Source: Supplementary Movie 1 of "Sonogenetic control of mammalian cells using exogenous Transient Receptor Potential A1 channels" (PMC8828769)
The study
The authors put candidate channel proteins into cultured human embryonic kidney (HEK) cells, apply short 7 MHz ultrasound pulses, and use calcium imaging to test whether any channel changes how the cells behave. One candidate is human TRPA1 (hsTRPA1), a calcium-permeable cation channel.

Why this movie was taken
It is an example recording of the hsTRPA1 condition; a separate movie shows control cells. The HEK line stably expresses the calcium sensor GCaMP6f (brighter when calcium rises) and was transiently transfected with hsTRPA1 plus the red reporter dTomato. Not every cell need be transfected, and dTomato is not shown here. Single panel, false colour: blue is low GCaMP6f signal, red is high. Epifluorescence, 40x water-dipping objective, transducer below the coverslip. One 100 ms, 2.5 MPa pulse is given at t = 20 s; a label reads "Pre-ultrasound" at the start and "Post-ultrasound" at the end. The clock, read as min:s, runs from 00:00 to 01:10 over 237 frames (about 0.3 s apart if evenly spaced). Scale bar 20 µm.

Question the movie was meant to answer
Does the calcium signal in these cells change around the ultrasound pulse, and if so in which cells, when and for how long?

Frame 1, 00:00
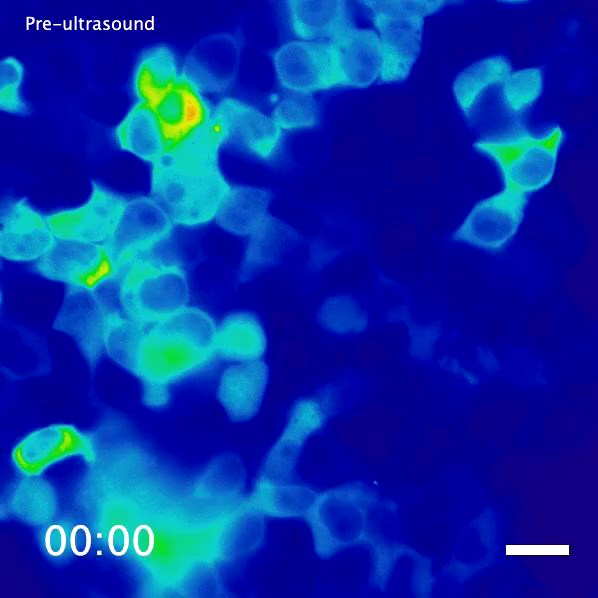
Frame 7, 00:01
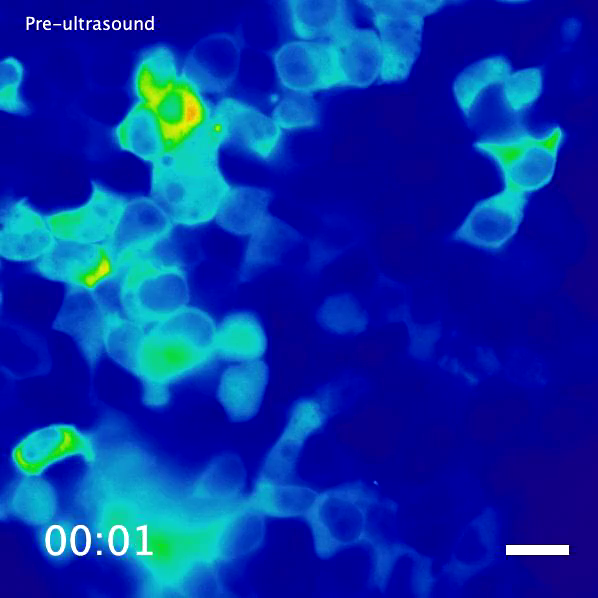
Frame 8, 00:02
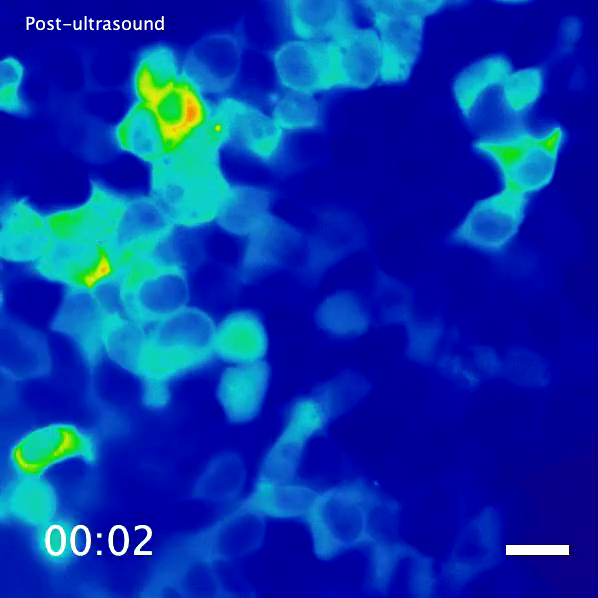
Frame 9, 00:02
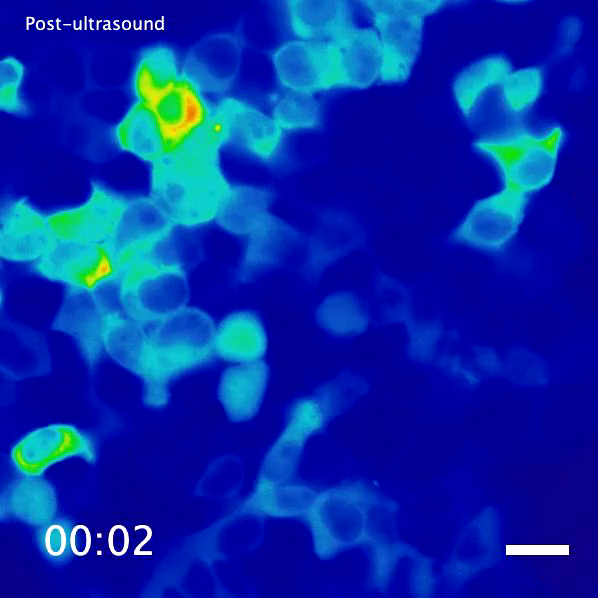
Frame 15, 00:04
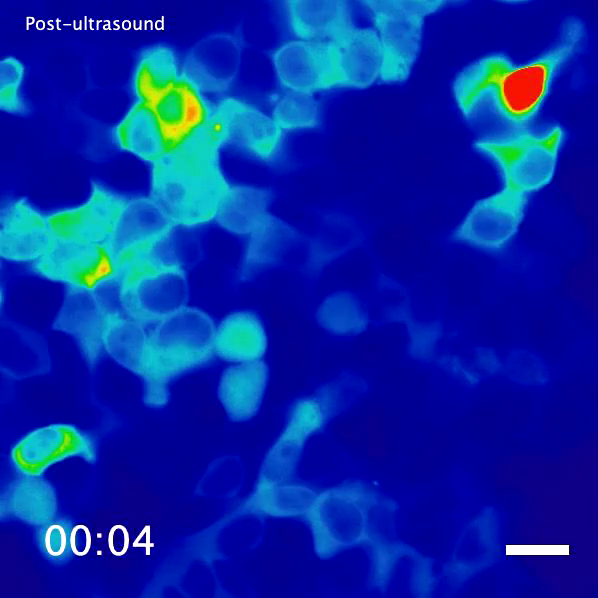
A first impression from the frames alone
The first two cells to fire were already drifting upward, or locally bright, before the label change. Seen: in the two-second baseline the bulb gains nearly half its signal and the left-cluster cell about a tenth. These are then the sites of the first two large responses, and the left-cluster front starts at the corner patch that was bright from frame 1. Inference: TRPA1 leak may prime local spots near a store-release threshold, so the pulse selects already primed cells. The alternative is that both events were spontaneous and already under way.

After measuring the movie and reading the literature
Two calcium responses had begun before the pulse
In one example movie of TRPA1 cells answering an ultrasound pulse, calcium signal was already climbing before the pulse at the starting points of the first two of four responding groups, so those two may not have been started by the ultrasound alone.

The movie is offered as cells expressing the channel TRPA1 answering one ultrasound pulse. Were the first two responders already active?

First, what is missing. There is one such movie, no sham pulse, no blocker and no red reporter, so cause cannot be tested here. The one test across cells, whether a climb before the pulse predicts a response, was weak (1 of 2 climbing segments responded, p=0.35).

The pulse time is clear. Between frames 7 and 8 the label changes, the picture jumps and a blurred floating mass vanishes. Frames 1-7 are true baseline, about two seconds.

In that window three places climb: a faint bulb at the end of a thin process beside the upper-right pair (about 40% on the colour scale), the left-cluster cell (about 9%) and a bright ring-shaped cell. In the control movie 0 of 2,312 blocks rise as much. The scale is not linear, so percentages are only a guide.

Two of the three places fired, and they were the starting points of the first two of four responding groups. At upper right a small front moved through the bulb before the pulse at roughly 3-5 um/s, and the signal entered the cell body, flat until then, at frames 12-13. The left cell climbed 0.0039 per frame before the pulse and 0.0036 after it, relative to a silent control, and ignited in its bright corner about 3.5 s after the pulse.

Several measurements go against a simple continuation. The ring cell climbed and never fired, and the last two responding groups were flat beforehand. The equal slopes depend on subtracting a field-wide optical change. The bulb tip paused just after the pulse, while the middle of its process stepped up at frame 8, which could be a pulse effect or refocusing. The later front was faster.

I therefore hold at about even odds that the left event was spontaneous, and a little less for the upper right. The idea that the pulse triggers primed cells remains possible. TRPA1 leak and store release are inference.

The field-wide brightening after the pulse is also seen in the control and should not be read as calcium.

The paper reports more spontaneous channel events in TRPA1 cells (Fig 2d) and counts responders by a fixed threshold. Its example calcium traces look flat before the pulse (Fig S2d). The climbs in this movie are not mentioned in what I read. They do not overturn the blocker and control data; they warn that two of the displayed responses may have been in progress.

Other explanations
1. Priming (first reader): TRPA1 leak brings spots near threshold and the pulse triggers them. About 35%. For: the upper-right front speeds up after the pulse; both fronts start at climbing sites. Against: no change of slope in the left cell after correction; the climbing ring cell went flat after the pulse.
2. Pulse-evoked, climbs coincidental. About 20%. For: 2 of 4 responding groups were flat before; weak prediction across segments; the process steps at frame 8. Against: both early fronts start exactly at climbing sites.
3. Focus drift, illumination or compression as the source of the climbs. <5%: neighbours and background are flat, with no shift. It does explain much of the frame-8 step.
4. Bright patch only thick or sensor-rich. Likely for its static brightness, since other bright spots do nothing; cannot explain a rise over time.
5. Excitation light, or carry-over from an earlier recording (Methods: 3 consecutive 90 s recordings per coverslip in the screen). Not excluded; these would be causes of the spontaneous activity.

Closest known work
Nearest opened: PMC8828769 (the source), spontaneous TRPA1 channel events in HEK cells (Fig 2d); same channel and cells, but electrical and millisecond-scale. Left as new: a slow calcium climb at the start site of 2 displayed 'responses', before the pulse.
PMC5501536 (opened in part): spontaneous focal and expanded calcium events in astrocyte processes, TRPA1-dependent hyperactivity under amyloid oligomers; different cells, no ultrasound.
PMC12786046 (opened in part): UVA light with a photosensitising drug activates TRPA1 in HEK293T; bears on the light rival only.
Search summaries only: PMC6177258 (TRPA1 sparklets in endothelium), PMC4288706 and PMC4300085 (models of local puffs becoming waves or aborting), PMC7804118 (ultrasound streaming and Piezo1).

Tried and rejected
Image shift, field drift and compression noise as causes of the climbs: rejected. Hot spots as a marker of responders: AUC 0.60-0.68, weak (AUC 0.65 at the coarsest segments). Climb as predictor: AUC 0.64-0.70 for all responders, 0.82-0.91 for early ones but with only 3-5 segments; no segment passed the climb threshold at the two coarser scales. My first 'corner' boxes missed the patch, redone in a check. A block near the clock digits gave a false change. One neuron script ran out of memory; its rerun was not used for the claim.

